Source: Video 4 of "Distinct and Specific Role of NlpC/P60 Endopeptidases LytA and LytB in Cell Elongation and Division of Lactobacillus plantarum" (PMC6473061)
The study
The authors inactivate, singly or in pairs, the four NlpC/P60 endopeptidases (LytA, LytB, LytC, LytD) of this rod-shaped Gram-positive bacterium. These enzymes are predicted to cut the peptide chains of peptidoglycan, the cell wall mesh. The authors then examine growth, cell shape and septum position.

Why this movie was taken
It follows live cells of the ΔlytB mutant (strain TR0015, a stable lytB deletion in NZ7100), labelled "Cell 1"; another movie shows a second example, and the parent strain was filmed separately. Bacteria grow on an MRS-medium agarose pad at 30 °C. The image is a single greyscale panel that looks like phase contrast (cells dark with a bright halo), with black bars at the sides and no fluorescent marker. The field starts with one cell. Frame interval and total duration are not stated, and no clock or scale bar is visible in the frames checked.

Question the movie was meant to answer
How do cells without LytB grow and divide over successive generations, in length, timing and position of division?

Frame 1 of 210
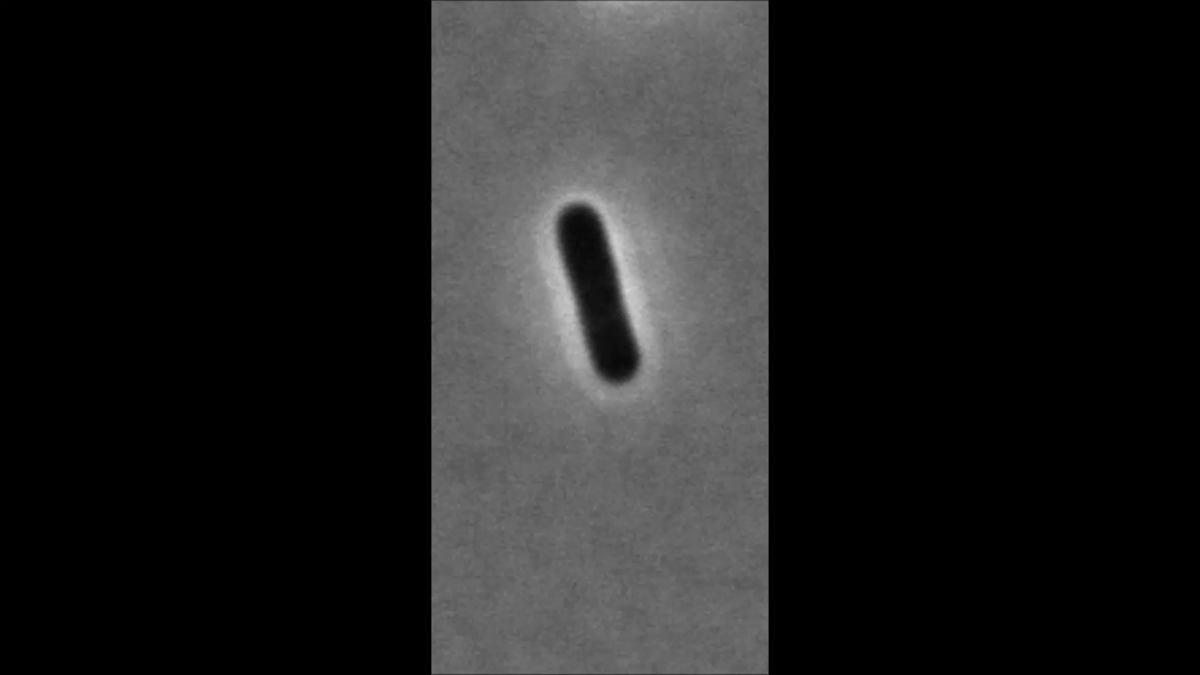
A single *Lactobacillus plantarum* cell without LytB is about to found a lineage on the agarose pad. Its shape is held by peptidoglycan, a mesh of glycan strands joined by short peptides that resists turgor. To lengthen, a rod must insert new strands into its side wall while hydrolases cut old bonds so the mesh can stretch. In rod-shaped bacteria generally, the tubulin-like protein FtsZ then forms a ring, usually near midcell, and directs septum synthesis; hydrolases later split the septum so the daughters can part. LytB is predicted to cut the peptide stems, so its loss could affect elongation, septum placement or daughter separation, and the three other Lyt enzymes may cover part of its role. Following length, timing and division position over generations should help tell these apart.

At the start, the mutant is still an intact rod, roughly four times as long as wide, with smooth sides and two rounded poles. Its evenly dark, phase-dense body argues against lysis. No clear constriction is visible, but phase contrast could miss an early septum inside the rod, so this may be one compartment or already two. One frame cannot show whether it is growing, nor whether this length is abnormal without the parent strain.

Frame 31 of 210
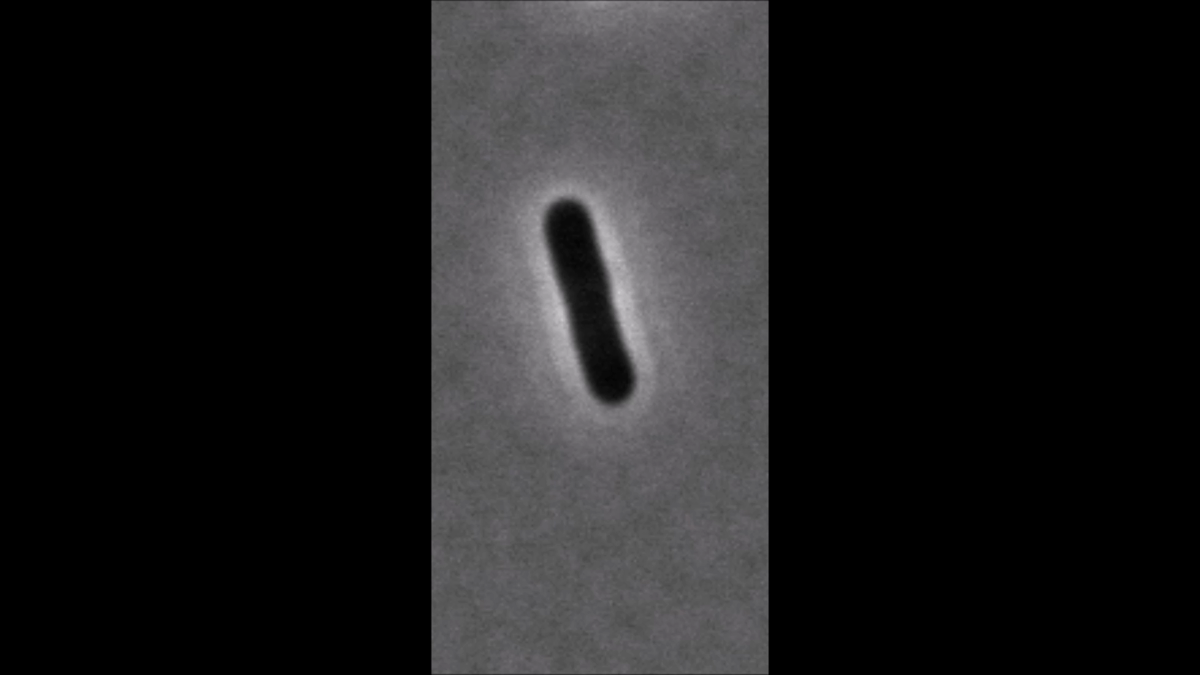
The LytB-less cell is growing: it has lengthened by about 15% while its width stayed nearly constant. New wall is therefore going into the cylinder rather than swelling the rod, and the remaining hydrolases probably still open enough bonds for turgor to stretch the mesh. LytB is thus not strictly required for elongation here, although without a time scale or the parent strain the rate cannot be called normal. The apparent pauses in lengthening are not growth arrests, because each image is held for seven or eight frames.

Near midcell, the flanks are becoming slightly uneven, with a shallow dip clearest on one side and a faint bend. This could be the first inward pull of wall at a division site, or simply uneven side-wall growth. No septum or separated daughters are visible, so division cannot yet be claimed. The body stays phase-dense, with no sign of lysis.

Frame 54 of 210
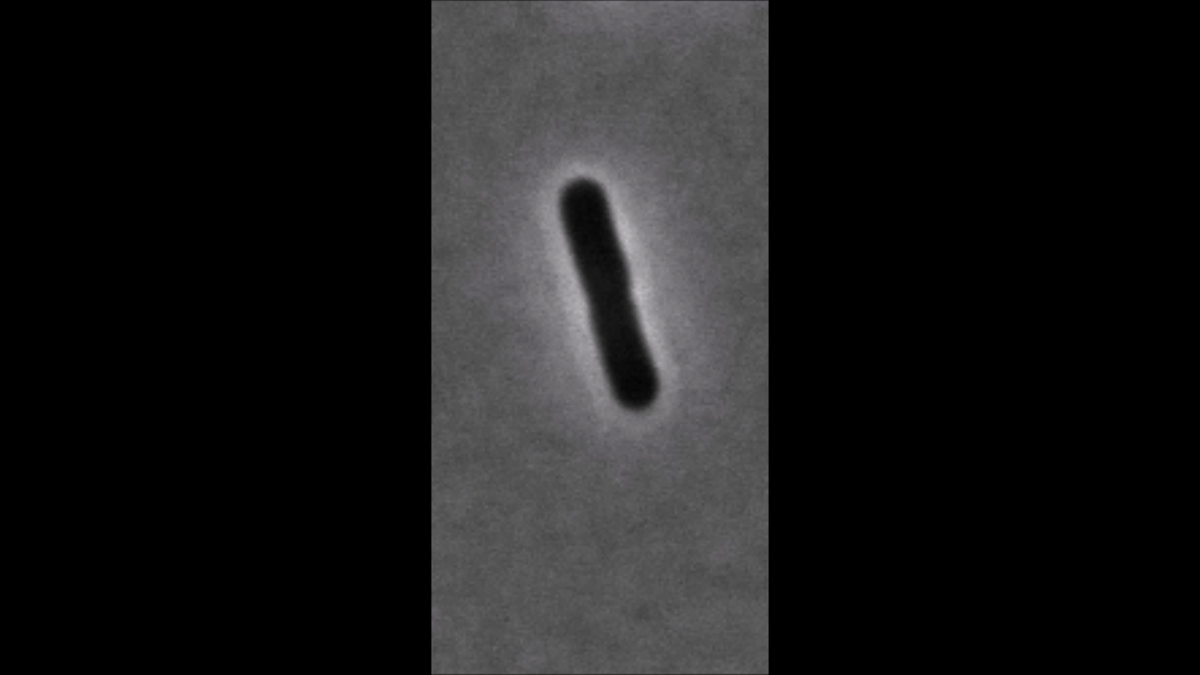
The LytB-less cell keeps elongating and now appears to be starting division close to its middle. It has gained roughly another 13% in length at nearly constant width, in similar increments with no clear slowdown, so side-wall growth probably continues while the division site forms.

The midcell dip described earlier has persisted and sharpened, and it now indents both flanks at about the same level across the rod, where the body also looks slightly less dark, as expected if the cell is thinner there. This favours a ring-shaped constriction over uneven side-wall growth. An FtsZ-guided machinery is probably drawing new wall inward, although neither FtsZ nor the septum can be seen. The site splits the cell into two nearly equal halves, so this first division shows no obvious misplacement.

The waist is still shallow and the halves remain joined, so the cell has not visibly separated; whether losing LytB delays septum splitting remains open.

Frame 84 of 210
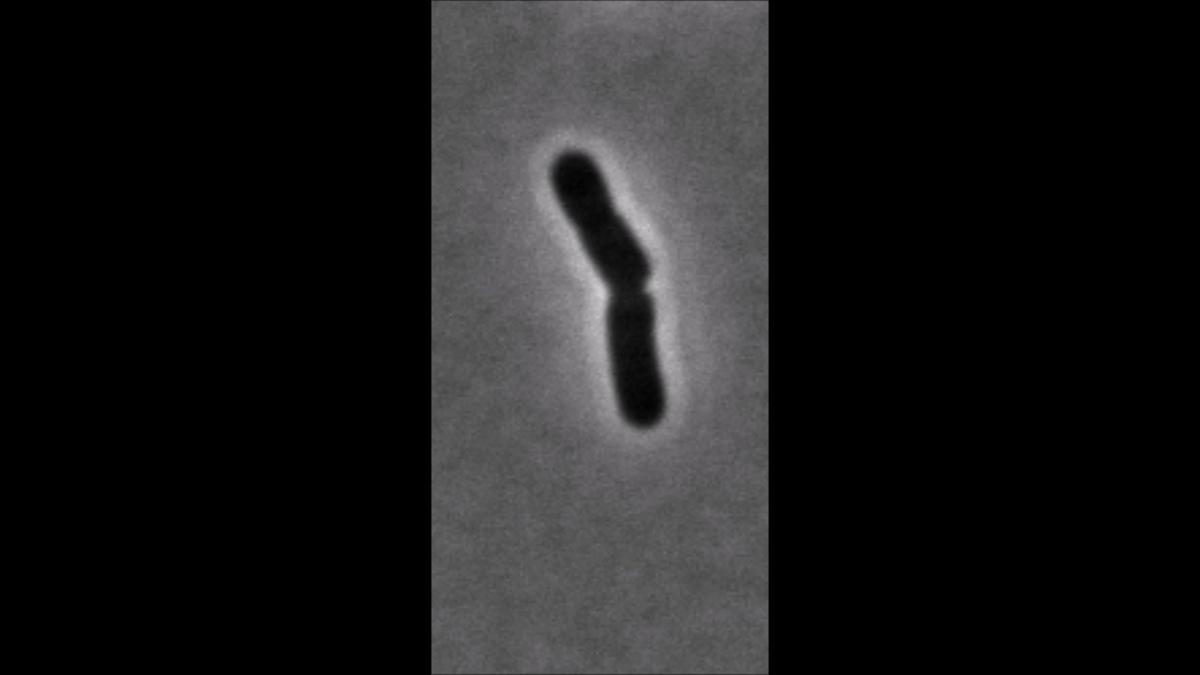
The LytB-less cell has moved from constricting to splitting its septum, although the two halves are still joined. The waist deepened only slightly at first, then rapidly late in this interval, becoming a sharp cleft with blunt shoulders that look like new poles. The cleft is deeper on one flank and the rod has kinked by about 20°, with that flank on the outside of the bend. This suggests the septal wall is opening unevenly, with the daughters pivoting on the side still attached. The remaining hydrolases probably cut it there, so LytB is not strictly required to begin separation; in this species the glucosaminidase Acm2 is known as the main enzyme that frees daughters (PMC3533731). A dark bridge persists, and phase contrast cannot show whether the cytoplasm is already sealed.

The pair has gained about 24% in combined length, so elongation continued through division. The daughters are nearly equal, roughly 53:47, which strengthens the case for a midcell septum. The slightly longer daughter also shows a shallow dip near its own middle, possibly the next division site forming before separation finishes, but it needs to persist to count.

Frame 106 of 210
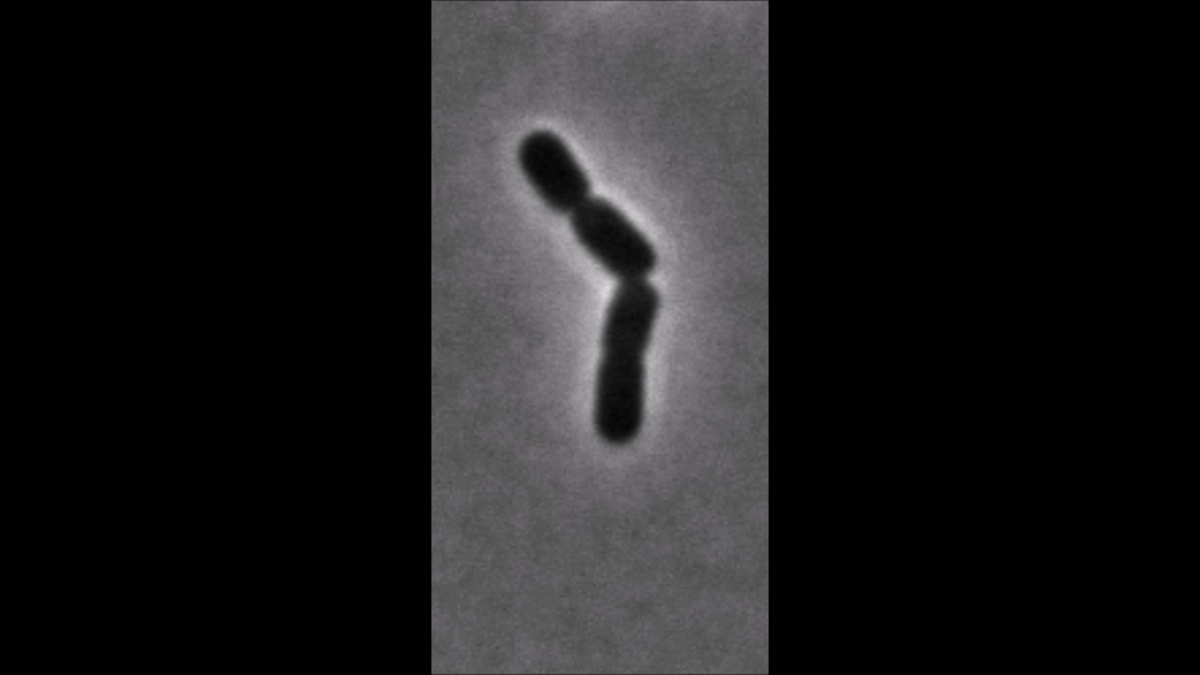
The first two LytB-less daughters are dividing again before they have fully separated, so the lineage is becoming a short chain. The dip noted earlier in one daughter has persisted and deepened into a sharp, two-sided cleft with rounded shoulders, confirming it as a division site. Its sister lags: it first bent, and now shows a shallow waist at the bend, probably an early constriction. Both sites lie near midcell, so placement still looks regular while timing differs between sisters.

At the first division site, the connection has narrowed and paled, and the kink has increased from roughly 20° to 50°. The remaining hydrolases have probably cut more of the septal wall, leaving a hinge as the growing daughters push against the agarose. That persistent link could reflect slow splitting without LytB, but normal cells may also stay attached for a while; the parent strain must decide.

Combined length rose by nearly 20% at similar width, so elongation continues alongside division.

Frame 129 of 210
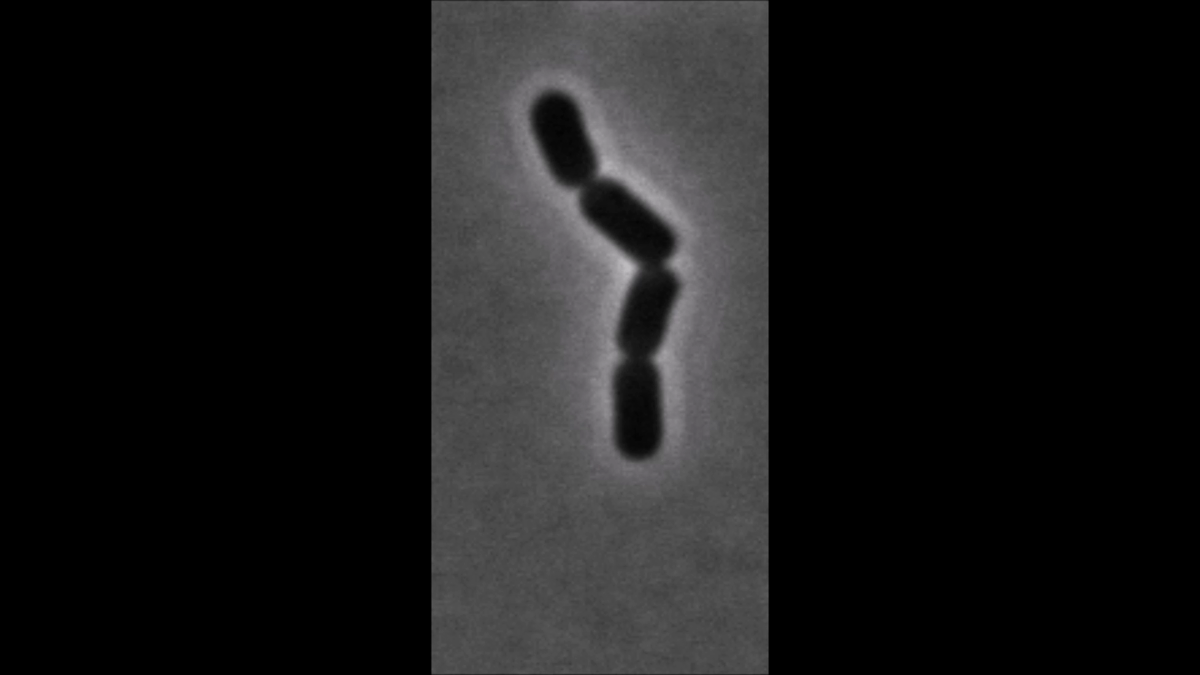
The lineage has completed a second round of constriction and is now a chain of four compartments without LytB, still joined end to end. The lagging sister caught up: its shallow waist deepened steadily into a two-sided cleft with rounded shoulders, confirming the constriction suspected earlier. Both second-generation sites lie close to midcell, giving roughly similar lengths, so placement still looks regular.

In the sister that divided first, the cleft has narrowed to a small, paler contact and the bend there has grown to nearly 30°. The remaining hydrolases have probably cut more of the septal wall, turning a rigid joint into a hinge. The oldest junction, by contrast, keeps its slender link and changes little in angle, so attachment has outlasted a whole further division round. That fits slow final separation without LytB, but agarose could also hold separated cells together.

Total length rose by about 15% at constant width; no clear third-round constriction is visible.

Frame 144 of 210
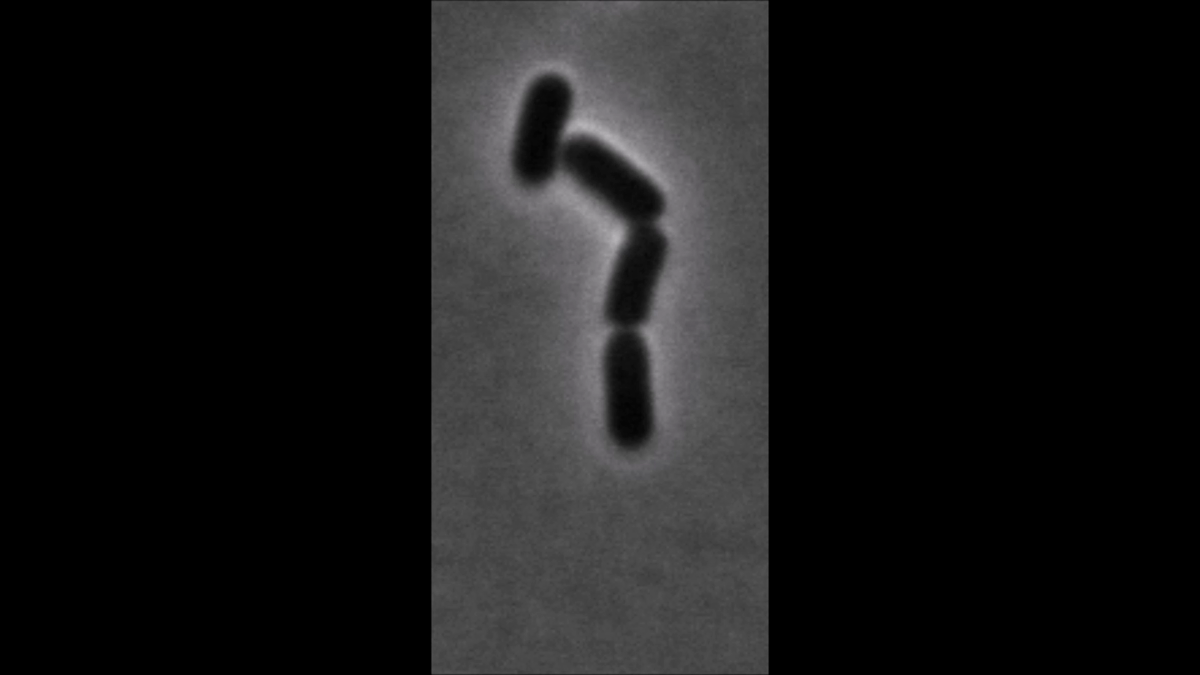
The lineage without LytB appears to have made its first near-complete cell separation, at the second-generation junction that constricted first. Early in the interval, the terminal cell swung abruptly by just over 30°, then nearly held its new angle. Its neighbour's pole, previously end to end with it, now rests beside its flank, with only a thin, paler zone between them. The remaining hydrolases probably cut most of the last septal wall, and stress stored in the growing chain then moved the freed end. A fine peripheral hinge may remain, since phase contrast cannot resolve it.

The oldest junction keeps its grey link and nearly the same bend, so a younger septum has opened further than an older one. Splitting is therefore possible without LytB but uneven in timing. The other young junction has narrowed and paled, with little bending.

All four cells lengthened, by roughly 10% on average at similar width, though rounding of the freed poles and slight blur make the single-cell values uncertain. None shows a convincing new constriction, so they are still elongating towards a third round.

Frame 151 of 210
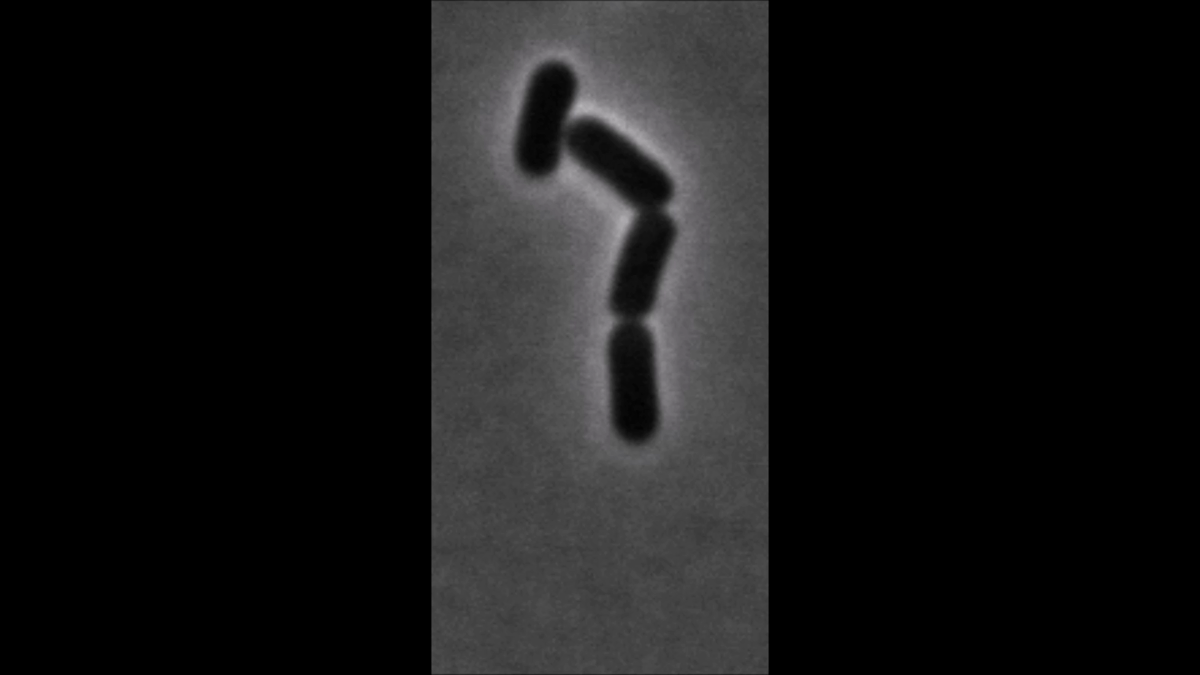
The four cells without LytB are still elongating between divisions, with no new separation. All four lengthened by a similar small amount, roughly 4–6%, at nearly constant width, so position in the chain makes no measurable difference to growth here. Wall is therefore still being added along the cylinders, probably with the remaining hydrolases loosening it. No cell has a convincing two-sided waist, so a third round of constriction is not yet visible. Slight curvature along some flanks could come from bending or early wall growth, and needs to persist to count.

The swung terminal cell keeps its angle, with its neighbour's pole still against its flank. This fits the earlier swing being a brief release of stress, with agarose or a residual wall link now holding the pair. The oldest junction keeps its grey bridge, and the other young junction remains narrow and pale, so neither has visibly opened further. All four bodies stay phase-dense, with no sign of lysis.

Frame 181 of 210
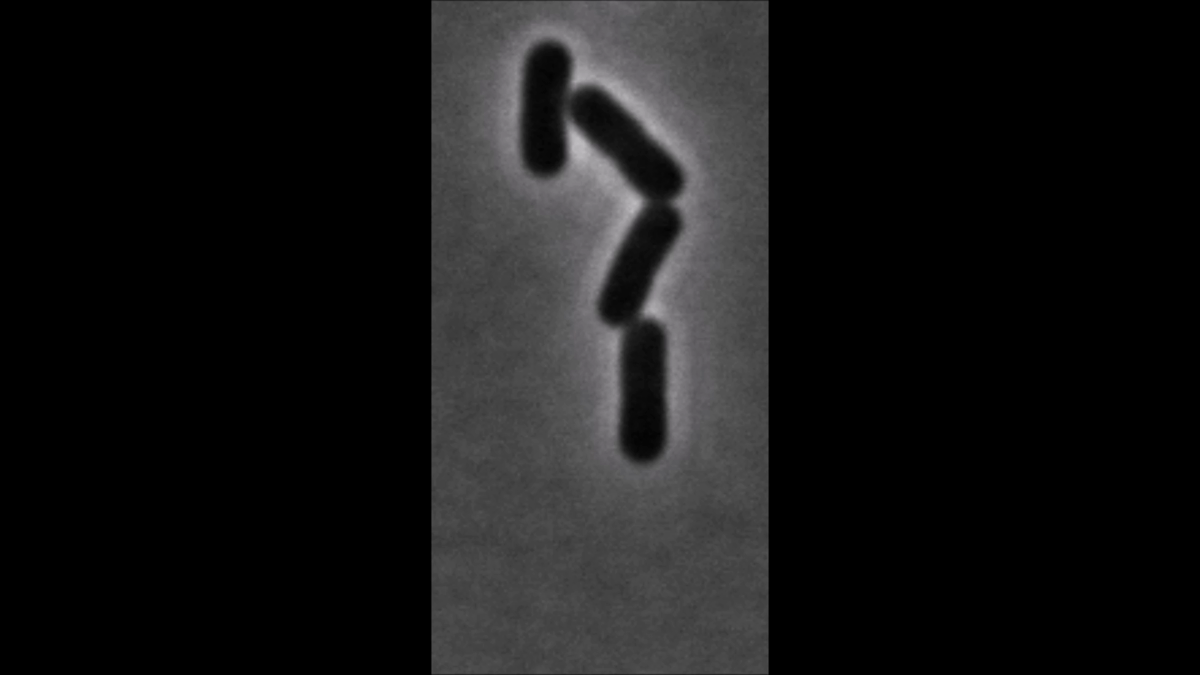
The second young junction has now given way, so both second-generation pairs appear to have largely separated without LytB. The linked poles stayed nearly end to end for most of the interval, then abruptly slipped sideways late on, leaving the terminal cell beside its neighbour's rounded tip. The remaining hydrolases probably cut the septal wall until growth-driven stress broke or bent the last link; the poles still touch, so a fine tether could remain. The oldest junction keeps a thin grey contact and nearly the same bend. It has now outlasted both younger junctions, so septum age alone does not set splitting, although agarose or packing may hold that pair together.

All four cells lengthened by roughly 14–18% at similar width. A third round of constriction is probably starting: the swung cell's neighbour has narrowed near its middle on both flanks, to about four fifths of its shoulder width. The newly slipped terminal cell shows only a much shallower dip. Both must deepen to confirm division sites.

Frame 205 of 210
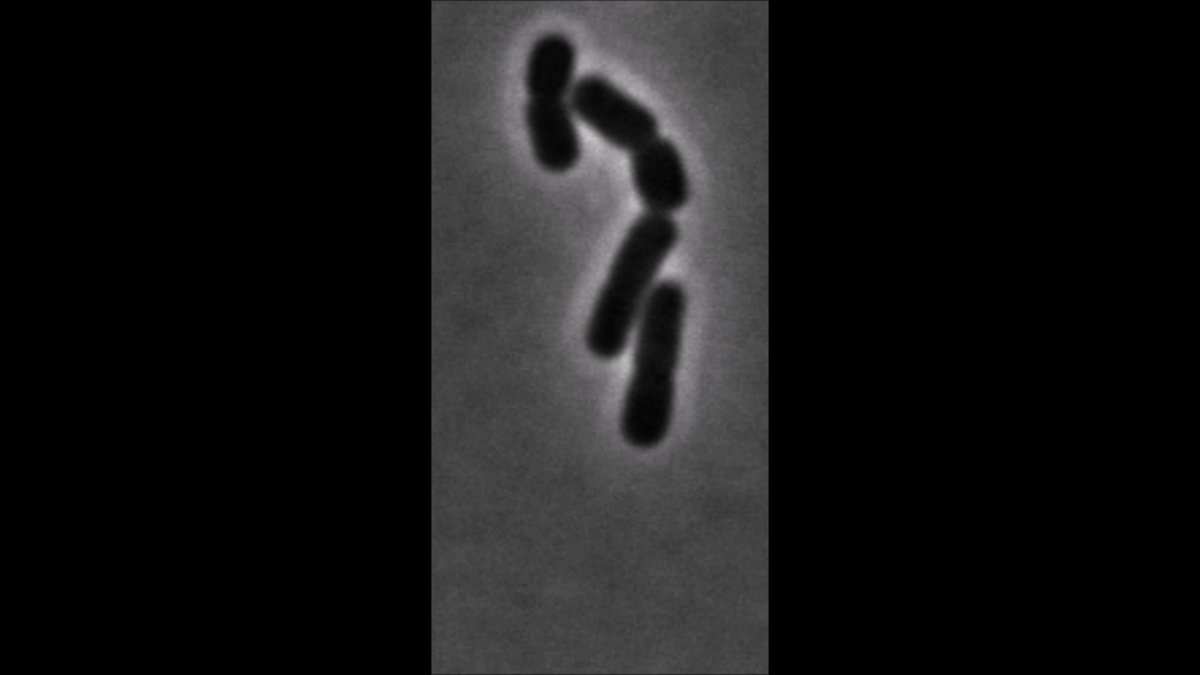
Cells without LytB have entered a third division round, with septa still fairly close to midcell but sisters out of step. The swung terminal cell and its neighbour now carry deep two-sided clefts, the neighbour's being the deeper, and both rods have hinged there. The terminal cell splits at about 46:54, its neighbour at about 56:44, and the slipped terminal cell has a shallower waist at about 45:55. These offsets are only slightly larger than in earlier rounds, and the separately filmed parent strain shows similar ones, so they do not reveal misplaced septa. In all three, the shorter compartment lies at the older pole, and in the last two it also looks wider. Uneven growth of the two halves could contribute. The fourth cell shows no clear waist although it is about as long as its constricting neighbour, so length alone does not set the timing.

The slipped cell has slid along its neighbour's flank, leaving a pale gap, which argues against the pole tether suggested earlier; the remaining hydrolases probably finished that cut. The oldest junction remains grey and narrow, though its bend relaxed as the adjoining cell hinged at its new cleft. Three cells lengthened by roughly 11–16%, while the swung terminal cell gained little as it constricted.

